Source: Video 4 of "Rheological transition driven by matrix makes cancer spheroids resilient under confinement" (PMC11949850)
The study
The authors grow ovarian cancer cells in suspension as spheroids of two forms, "moruloids" (mulberry-like, no lumen) and "blastuloids" (smooth, compacted, with an internal lumen and an outer matrix coat). They push them through a narrow microfluidic channel, meant to mimic confined spaces of the peritoneal cavity, and compare their mechanics.

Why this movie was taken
It shows blastuloids of G1M2, a patient-derived xenograft ovarian cancer line, as a companion to a moruloid movie of the same line and to OVCAR-3 movies. Single panel, greyscale transmitted light with no fluorescent marker; no genetic or drug treatment is stated. The PDMS device has wide regions joined by a narrow constriction. The methods give blastuloids harvested after 7 days of culture, flow by syringe-pump withdrawal at 1,000 µl/h, and a high-speed camera at 1,000 frames per second (10x for single channels). The file has 108 frames; no clock or scale bar is visible in the frames seen, and it is unsure whether every recorded frame is kept. The paper gives 1 pixel = 1 µm, but this file may be rescaled.

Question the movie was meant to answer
How do the shape and movement of a G1M2 blastuloid behave as it enters, crosses and leaves the narrow channel?

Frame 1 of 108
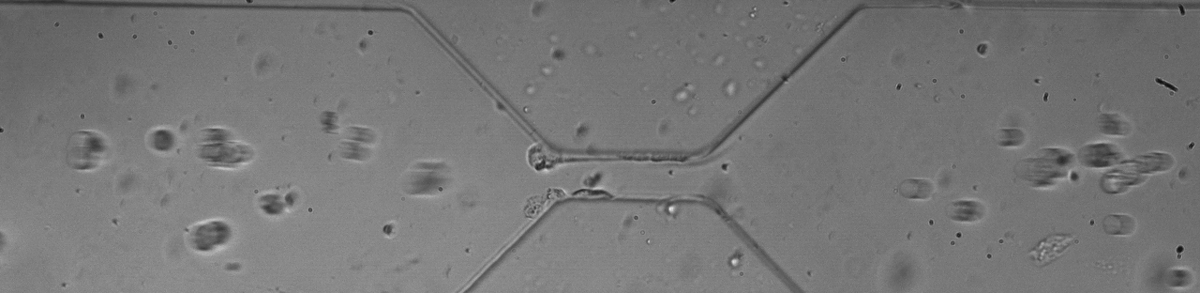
Blastuloids are multicellular clusters of ovarian cancer cells, here the patient-derived line G1M2. Their cells are held together by cell-cell adhesions, compacted around a fluid-filled lumen and wrapped in a matrix coat. In other epithelia, junctions, cortical actomyosin and basement membrane share load, so a hollow cluster may flatten its cavity and stretch its wall, while a solid one must shift cells past each other. Pulling blastuloids through a constriction tests whether they deform as one body, shed cells or jam, and whether they recover their shape afterwards, as might matter for clusters spreading through tight peritoneal spaces.

At this moment no large cluster is squeezing through. Clusters of varied size, and probably some single cells or fragments, are carried in both wide regions; the largest are about as broad as the gap, so only those should be strongly compressed. Many are streaked along the channel axis, which fits motion during exposure, so their elongation cannot yet be read as strain, and neither lumen nor coat can be resolved. Cellular material sits at the mouth and along the walls of the constriction, probably stuck from earlier passages; it may narrow the path and add friction. The flow direction cannot be determined from one frame.

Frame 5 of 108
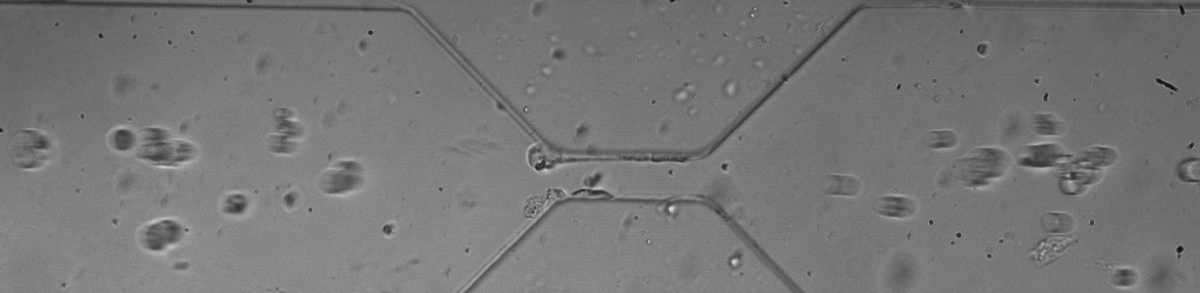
Flow now has a direction: every drifting cluster moves the same way, so one chamber holds clusters approaching the constriction and the other holds clusters that have presumably just passed it. The stuck cellular material I placed at the mouth therefore sits mainly at the exit. The first crossing is already visible: a thin, faint fragment streaks through the throat and is out beyond the exit by the fourth frame, far too narrow to be squeezed.

The clusters are carried passively; if all frames were kept, this is about 4 ms, far too short for active remodelling. The downstream cluster nearest the exit slows as the channel widens, and its streaking eases, which supports motion blur over true stretch. It stays whole, as do its neighbours, probably through cell-cell adhesion and matrix, though their passage was not seen. One small body parts from a cluster only because it is stationary, probably stuck to the device, so this is not shedding. Two other bodies draw together because the faster catches up, which need not mean adhesion. Upstream, the clusters advance, but none has yet entered the gap, so deformation and recovery remain untested.

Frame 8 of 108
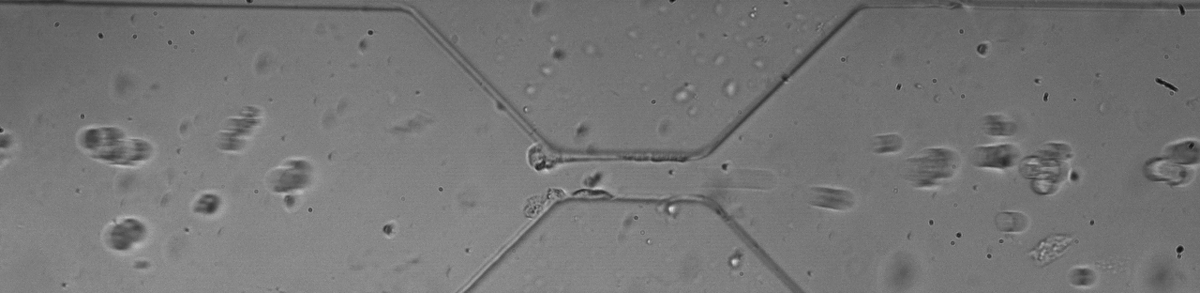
The first cell-sized body now reaches the constriction, and the narrowing channel accelerates it: its step per frame grows by about half while the next cluster back speeds up less. Its widening streak grows with its step, so this is mostly exposure blur, not stretch. It is roughly half as broad as the gap and is probably a single cell or small fragment, so it enters without being squeezed and says nothing yet about blastuloid stiffness.

Downstream, what looks like a chain-like cluster tilting across the flow is a two-lobed cluster passing a smaller body. The smaller body lay ahead of the cluster, barely touching it, when the movie began; the cluster runs nearer the midline, where the flow is faster, and has drawn level and now moves past. Their overlap therefore gives no evidence that adhesions hold against shear. The cluster's own two lobes do stay together. The round body and the cluster behind it now overlap, though contact or adhesion cannot be told from projection. The ovoid cluster slows slightly and passes over a stationary body without visible disruption. The larger upstream clusters have still not entered.

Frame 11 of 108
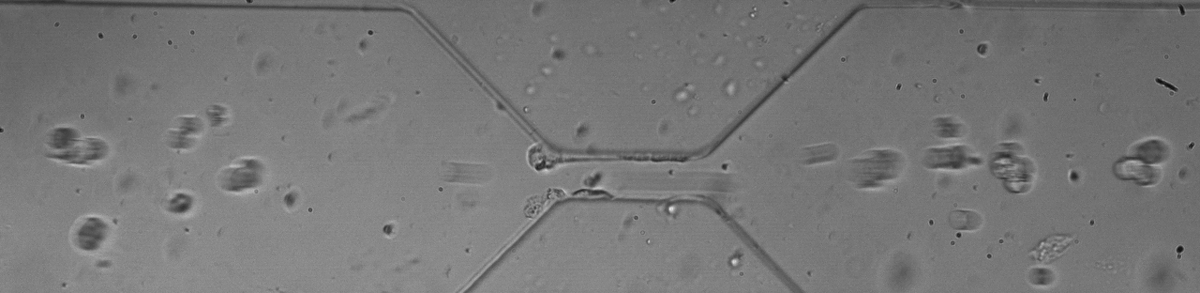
The first small body has crossed the constriction and the second, also narrower than the gap, is inside, so neither passage forces cells to deform. The first spans the throat in roughly two recorded frames, a few milliseconds at most if none are missing, with no sign of sticking at the cell-lined exit. Its streak shortens as the widening chamber slows it, while its breadth stays about the same, so what looked like stretch was mostly motion blur.

Downstream, the two-lobed cluster completes its overtaking: the small outer body now lags clear behind it, no strand of cells joins them, and the two lobes stay together. Two unattached bodies passing in flow that is faster near the midline explain this best, though a weak contact may have let go. The elongated cluster likewise keeps sliding past the round body it overlaps, which argues against firm adhesion.

The large upstream clusters are speeding toward the mouth, still unsqueezed, so blastuloid deformability remains untested.

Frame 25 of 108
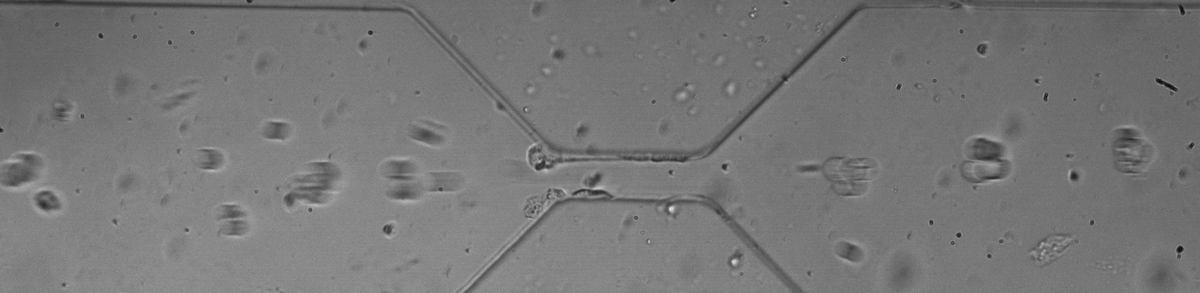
The first large cluster has now crossed the constriction whole. It is nearly as broad as the gap, yet it is carried in, through and out within about five recorded frames without lodging at the cell-lined exit. It emerges with about its original breadth, so any squeeze was slight or reversed too fast for active actomyosin remodelling; elastic recoil of adhesions, cortex and matrix is probable. Blur in the throat hides its shape there, so strain cannot be measured, nor a collapsing lumen confirmed. The dark knob now at its leading edge is a stationary body it is passing, not shed cells.

Its followers emerge as several bodies that fan out with the widening flow, so they were probably neighbours, though a weak link may have broken. Farther downstream, an ovoid cluster overtakes a smaller body while its own two lobes stay together, as expected if only the lobes adhere. Another large cluster is nearing the mouth, still unsqueezed.

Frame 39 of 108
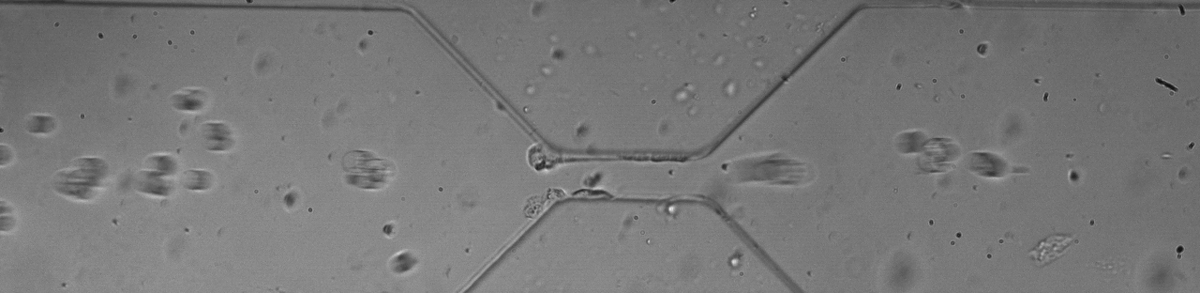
A second large cluster, of gap-like breadth or slightly more, crosses the constriction without lodging, moving from the mouth to emergence in about two to four recorded frames. It came in as a dark lobe lying beside a pale lobe with a sharp, ring-like rim, and these had begun to slide past each other before the throat. Beyond the exit it is a compact, lobed group that still carries the ring-like lobe, but it is about 15% narrower than on approach. Its cells or lobes have therefore probably rearranged, or the group has turned, rather than simply sprung back; blur hides its shape in the throat. It shows no sign of coming apart. The small body leading it ran ahead in the converging flow and was caught up again beyond the exit. That reversal fits separate bodies spaced by flow rather than a cell being shed. Another small body enters alongside and veers toward the chamber wall after the exit, so it was not firmly attached.

The next, two-lobed cluster has reached the mouth. Its side-by-side lobes came to overlap and its profile narrowed before the throat, so converging flow probably turned it or brought unattached bodies together; wall compression cannot explain this. Farther downstream, clusters keep their outlines, showing no delayed breakup.

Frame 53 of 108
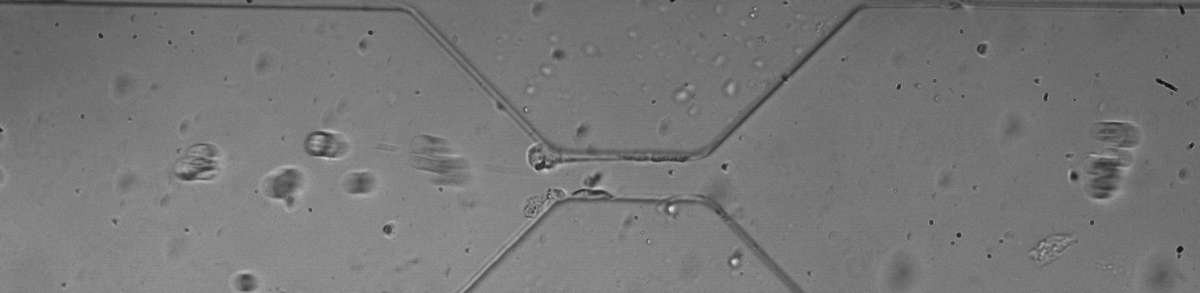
The two-lobed cluster crosses within about five recorded frames and emerges as two bodies. They first touch or overlap beyond the exit, then fan apart in the widening flow, their sideways spacing roughly doubling. What I called one two-lobed cluster was therefore either two loosely associated bodies or a cluster whose weak junction failed; blur in the throat hides which. Each body then keeps its breadth while its streak shortens as it slows, so the apparent elongation was mostly blur. The paler one shows a clear interior inside a sharp rim, which could be a lumen but could also be optical.

The trailing trio spreads into single file as converging flow accelerates its leader; the small leader passes freely. A broad body now at the exit is probably the other two, side by side or overlapping, so its breadth cannot be read as expansion.

The earlier large blastuloid remains compact and lobed, without delayed breakup. A new group, lying across the flow and together broader than the gap, is approaching.

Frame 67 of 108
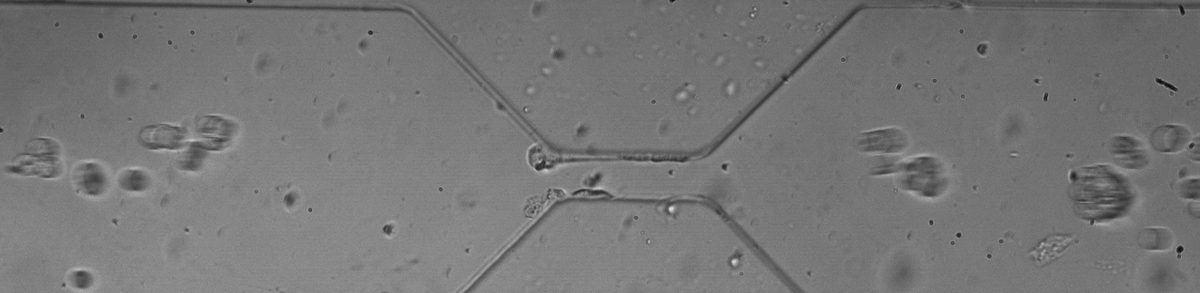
No blastuloid is inside the constriction during this interval, but the first single cluster clearly broader than the gap has entered upstream. It is about 1.4 times as broad, with a lobed multicellular outline and no resolved lumen, so passing will require its cells, cavity or junctions to yield. The rounder, pale bodies around it have thin, sharp rims and could be hollow, though the arcs inside some may be blurred edges.

The group lying across the flow now shears apart: the smaller outer body runs ahead, and a small pale piece moves from behind the large dark cluster to in front of it. These are probably loosely associated or separate bodies. The dark cluster lags although nearer the midline, so my midline-speed explanation is too simple; size and height in the channel probably matter too.

Downstream, the broad body at the exit resolves into two overlapping bodies, supporting the earlier reading. Both slow and close on the pale one ahead, and none visibly disintegrates.

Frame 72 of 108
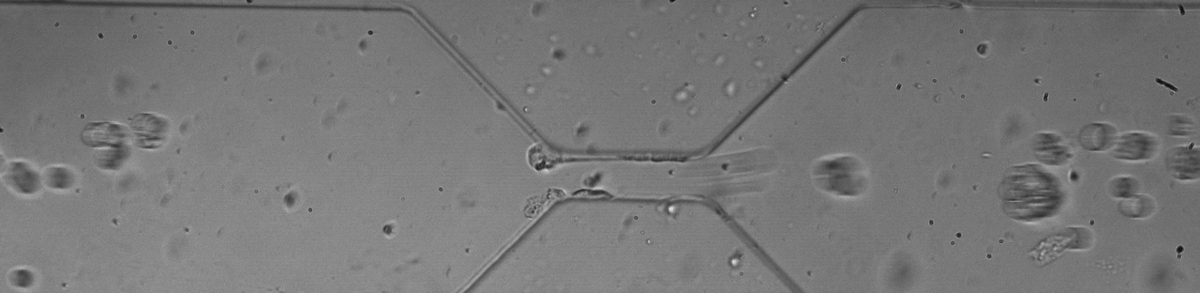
The group that lay across the flow is now clearly separate bodies. The two pale leaders more than double their step per frame as they reach the mouth, while the dark cluster quickens only slightly and falls well behind. No strand of cells is drawn out between them and the dark cluster stays whole, so loose association or mere proximity fits better than a junction tearing. The leaders' streaks lengthen with their speed, so their apparent stretch is mostly blur; whether they are squeezed together in the gap is not yet visible.

The oversized upstream cluster keeps its breadth and lobed outline while drifting at much the same steady pace as its smaller neighbours, so it is still far enough from the funnel that the flow neither stretches nor sorts it visibly. The knob that shifts from its front to its rear is a stationary body it passes, not a shed cell.

Downstream, the overlapping bodies continue rearranging around the pale one without visible disintegration, again suggesting little firm adhesion between them.

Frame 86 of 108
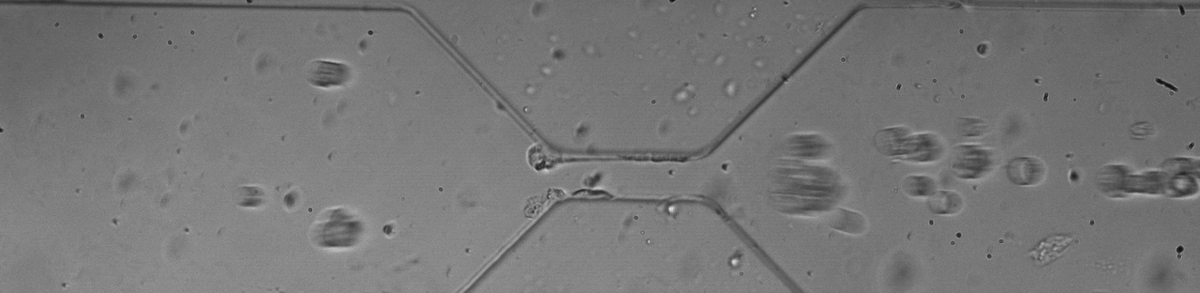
The dark blastuloid, about as broad as the gap, has now crossed whole, going from the approach to the exit chamber within about five recorded frames. It regains close to its approach breadth as it slows, again fitting a small elastic squeeze of junctions, cortex and coat. Its slanted streak just beyond the exit follows its path and fades with speed, so it is mostly blur. The two pale leaders emerged ahead of it and fanned toward opposite sides, supporting separate bodies rather than a cluster torn in the throat.

The oversized blastuloid has meanwhile reached the funnel, its step per frame growing by about three-quarters. It stays lobed and still clearly broader than the gap, so converging flow alone strains it little; wall compression is yet to come. A smaller neighbour draws level beside it and may compete for the gap, and a small pale body trails close behind on its other side. The pale body that overlapped a granular patch leaves it unchanged, so that patch is stuck material, not shed cells.

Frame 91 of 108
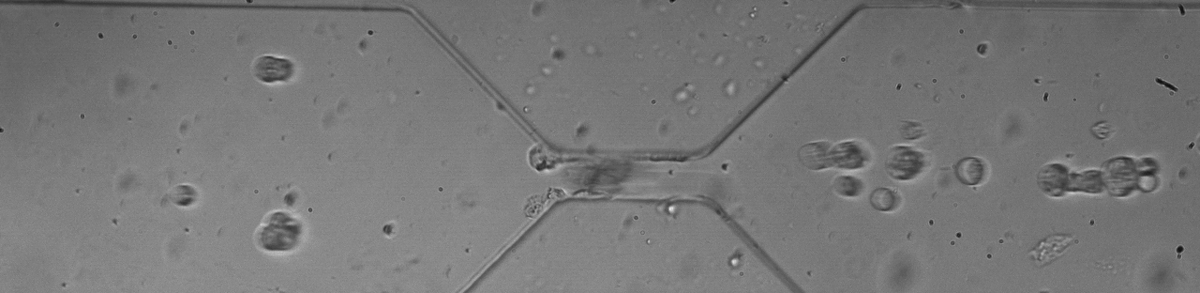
The oversized blastuloid is now being squeezed, the clearest compression so far. Its main body, about 1.4 times the gap, and the smaller neighbour beside it straddle both corners of the mouth, then occupy a passage about half their combined breadth. Cells probably shift at their junctions and the body lengthens or bulges in depth; a lumen could also flatten, but none is resolved. The neighbour's move in front, behind or over it would account for part of the narrowing, so the whole change is not strain.

It does not lodge, and by this frame it lies beside the stuck material near the exit; whether it leaves intact or recovers is not yet visible. The pale body trails it into the throat separately.

Meanwhile clusters in both chambers slow together and sharpen. Their steps fall by nearly half, almost all of it within two frames and just as the blastuloid meets the corners of the mouth. The blastuloid therefore probably plugs much of the gap and raises flow resistance, but flow does not stop, so fluid still leaks around or over it. A pump fluctuation that happened to coincide is possible but less likely.

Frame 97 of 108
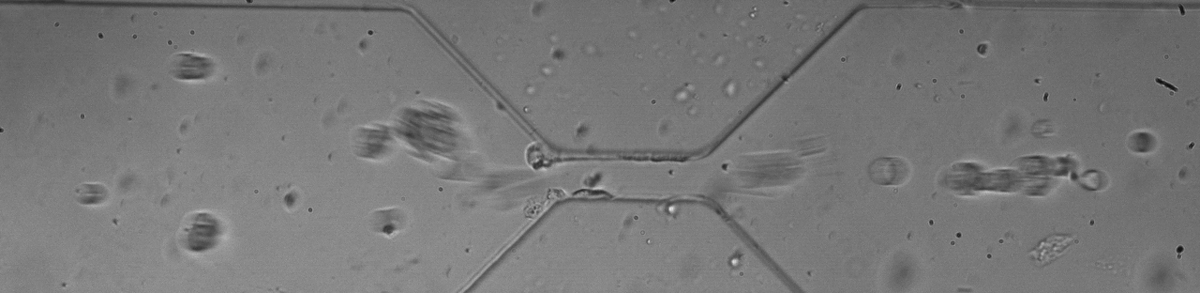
The oversized blastuloid leaves the constriction as a coherent body, and its squeeze reverses quickly. Its main body bends around the exit, then widens within about three recorded frames to roughly 1.3-1.4 times the gap, close to its approach breadth, with a rounded outline. Elastic recoil of junctions, cell cortex and coat is probable, since active remodelling would be too slow. Slanted motion blur still inflates its apparent size, and no lumen is resolved.

Two smaller bodies emerge ahead of it. Their breadths match the neighbour that entered beside it and the pale body that trailed it, so three bodies entered and three left: both small ones probably slipped past the slower blastuloid in the throat, and a shed lobe is not needed, though blur cannot exclude one. The narrower one veers away; the blastuloid catches up with the other, so their contact need not be adhesion.

As it comes out, clusters in both chambers regain their earlier speed, distant downstream steps roughly doubling, then ease slightly as followers enter. This timing favours a transient plug over pump fluctuation. The blastuloid also shoves the soft knob of cellular material at the exit corner out of shape; by this frame the knob is springing back, still attached, so it is compliant and probably adds friction. Smaller followers then cross separately.

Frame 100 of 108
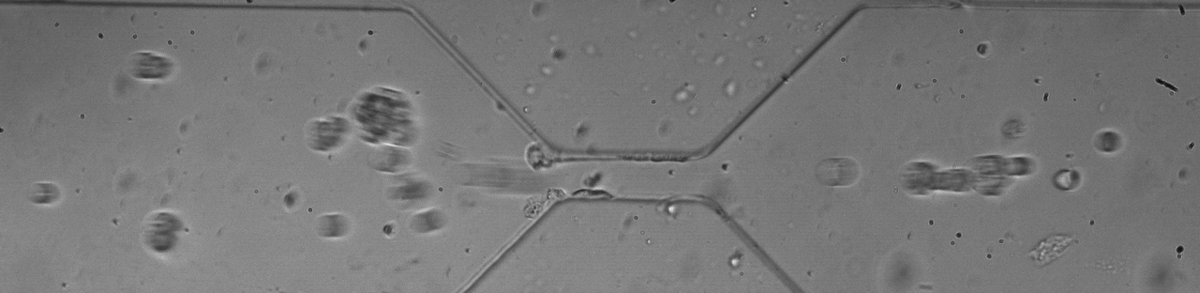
The oversized blastuloid holds the rounded shape it regained, showing no delayed collapse or breakup after its hard squeeze. As it slows, it keeps about 1.4 times the gap's breadth while its streak shortens, so its length was partly blur. Lobes of separate cells show more clearly, but no lumen is resolved. The body ahead keeps nearly constant spacing from it, which fits adhesion or simply shared flow. A pale follower catches up beneath it, and two others spread apart, so this crowding need not be aggregation.

The next cluster, slightly narrower than the gap, passes from approach to exit within about three recorded frames. A small ring-like body that came up beside it at the mouth crosses with it and emerges overlapping its front, so this is two bodies, not one stretched cluster. Clusters in both chambers slow by only about a tenth meanwhile, far less than the near-halving during the hard squeeze, so plugging seems to depend strongly on how far a cluster exceeds the gap.

Upstream, a chain of bodies advances with little change in spacing, so they may be linked. The small ring-like body at its tail falls behind; loose overlap is likely, though a weak contact may have parted.

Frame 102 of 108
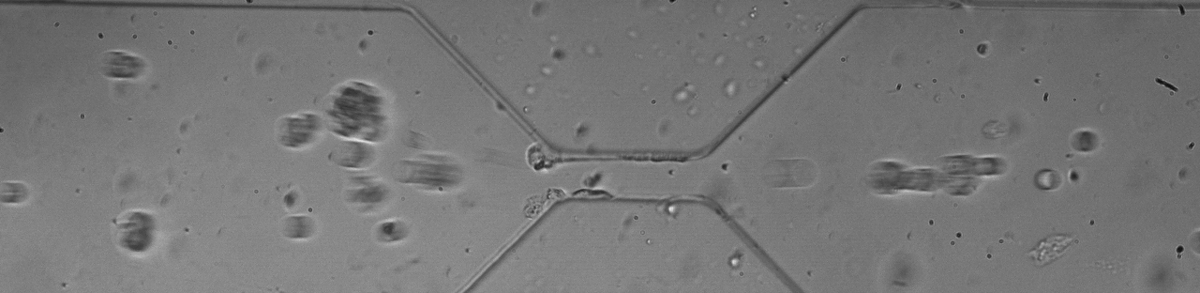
The latest cluster to cross, the one slightly narrower than the gap, brakes in the widening flow: its step falls by roughly a third and its streak shortens by about a quarter. Its breadth increases slightly at first, then holds. This could be minor elastic relaxation of junctions and cortex, but blur at the exit blunts its edges, so I would not call it recovery from a squeeze.

The oversized blastuloid keeps its rounded, lobed outline and breadth, so its recovered shape is lasting over these frames. The body ahead now begins to draw away, because the blastuloid slows more, and the pale one beneath slides past it faster; neither behaves as if firmly adherent. The dark spot that appears within a small neighbour is a stationary speck it passes over, not a nucleus or dense core.

Upstream, the chain advances with almost unchanged length, still compatible with linkage, whereas its ring-like tail lags further. The speck exposed behind that ring is stationary, not shed material. The pale leader accelerates toward the mouth, still unsqueezed.

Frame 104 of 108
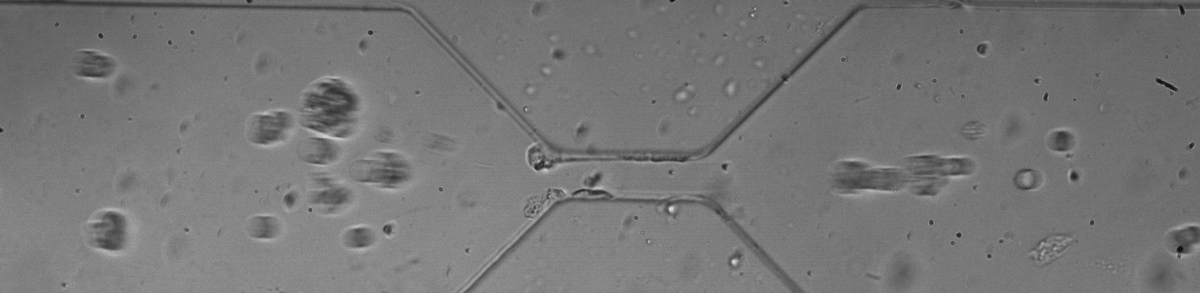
The oversized blastuloid drifts on with its rounded, lobed outline and breadth unchanged, so its recovery looks complete at this resolution. The pale body beneath still edges past it, and the body ahead continues to pull away, so the three were grouped by flow rather than joined. The latest cluster to cross keeps its breadth while its streak shortens with each slower step, which makes its elongation mostly blur. Its paler, narrower front is the ring-like body that entered beside it, so their overlap is not a pair of cell lobes.

The pale leader, narrower than the gap, now more than doubles its step and fades to a faint streak in the throat. It has room to pass without squeezing, so the fading reflects exposure blur, not lysis.

Upstream, the chain's front pulls slightly ahead of its rear, lengthening it by only about 2-3%. Converging flow is probably beginning to load any junctions between its bodies or to space unattached ones, though growing blur contributes. Its ring-like tail is clearly detached. The dark spot near the small neighbour is left behind, confirming that it is stationary.

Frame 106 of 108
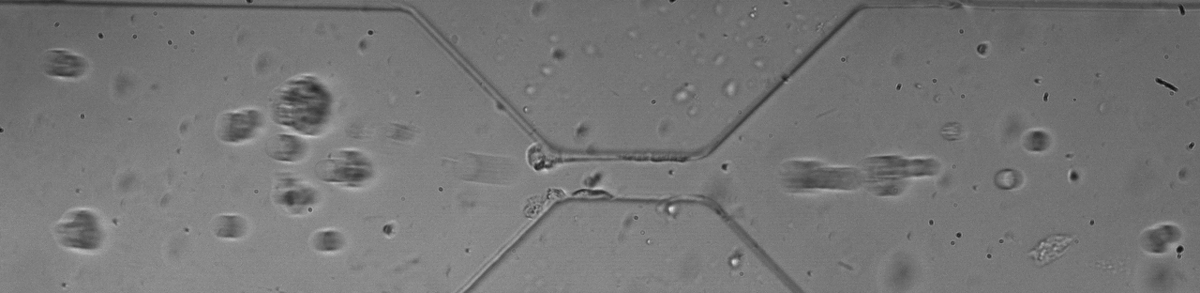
The chain of bodies upstream is now being drawn out more strongly as it enters converging flow. Its front takes steps roughly a quarter longer than its rear, and it lengthens by about another 10%. No clear gap opens, so the bodies may be linked by adhesions under rising tension or may be overlapping ones sliding apart; lengthening blur adds to the apparent stretch. The ring-like body falls further behind.

The pale leader emerges beyond the exit still narrower than the gap, and its visible outline confirms that its earlier fading was blur, not lysis.

The oversized blastuloid keeps its rounded, lobed outline, with no late relaxation, while the body ahead keeps drawing away from it. The latest cluster slows and shortens slightly at constant breadth, mostly from less blur, and the pale body at its front keeps about the same spacing from it, so the two are now carried together. The dark centre appearing in the small cluster nearby is a stationary particle it is crossing, not a necrotic core or a lumen.

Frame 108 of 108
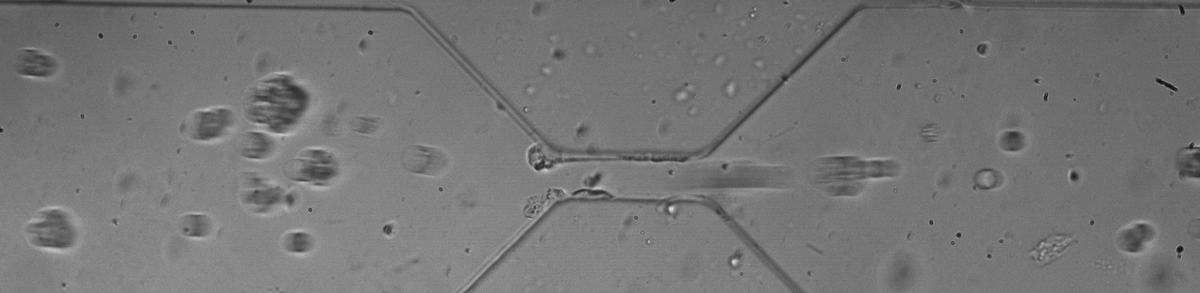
The converging flow finally pulls the upstream chain apart. Its front body accelerates into the constriction with each step larger than the last, while the rear body gains little speed, so the overlap becomes a clear gap. No strand of cells is drawn out between them, which favours separate bodies over a failing junction, though a weak contact may have parted. The front body is narrower than the gap, so its fading streak is blur. The rear body, nearly as broad as the gap, keeps its narrow tail, and the movie ends before it crosses.

Downstream, the pale leader shortens as it slows but keeps its breadth. The latest cluster and the pale body at its front still hold their spacing. The oversized blastuloid stays rounded and lobed, now well separated from the body that left the throat just ahead of it.

Overall, the clearest squeeze here was quickly reversible and caused no visible breakup, consistent with an elastic, cohesive cluster. Neither lumen collapse nor its contribution could be resolved.

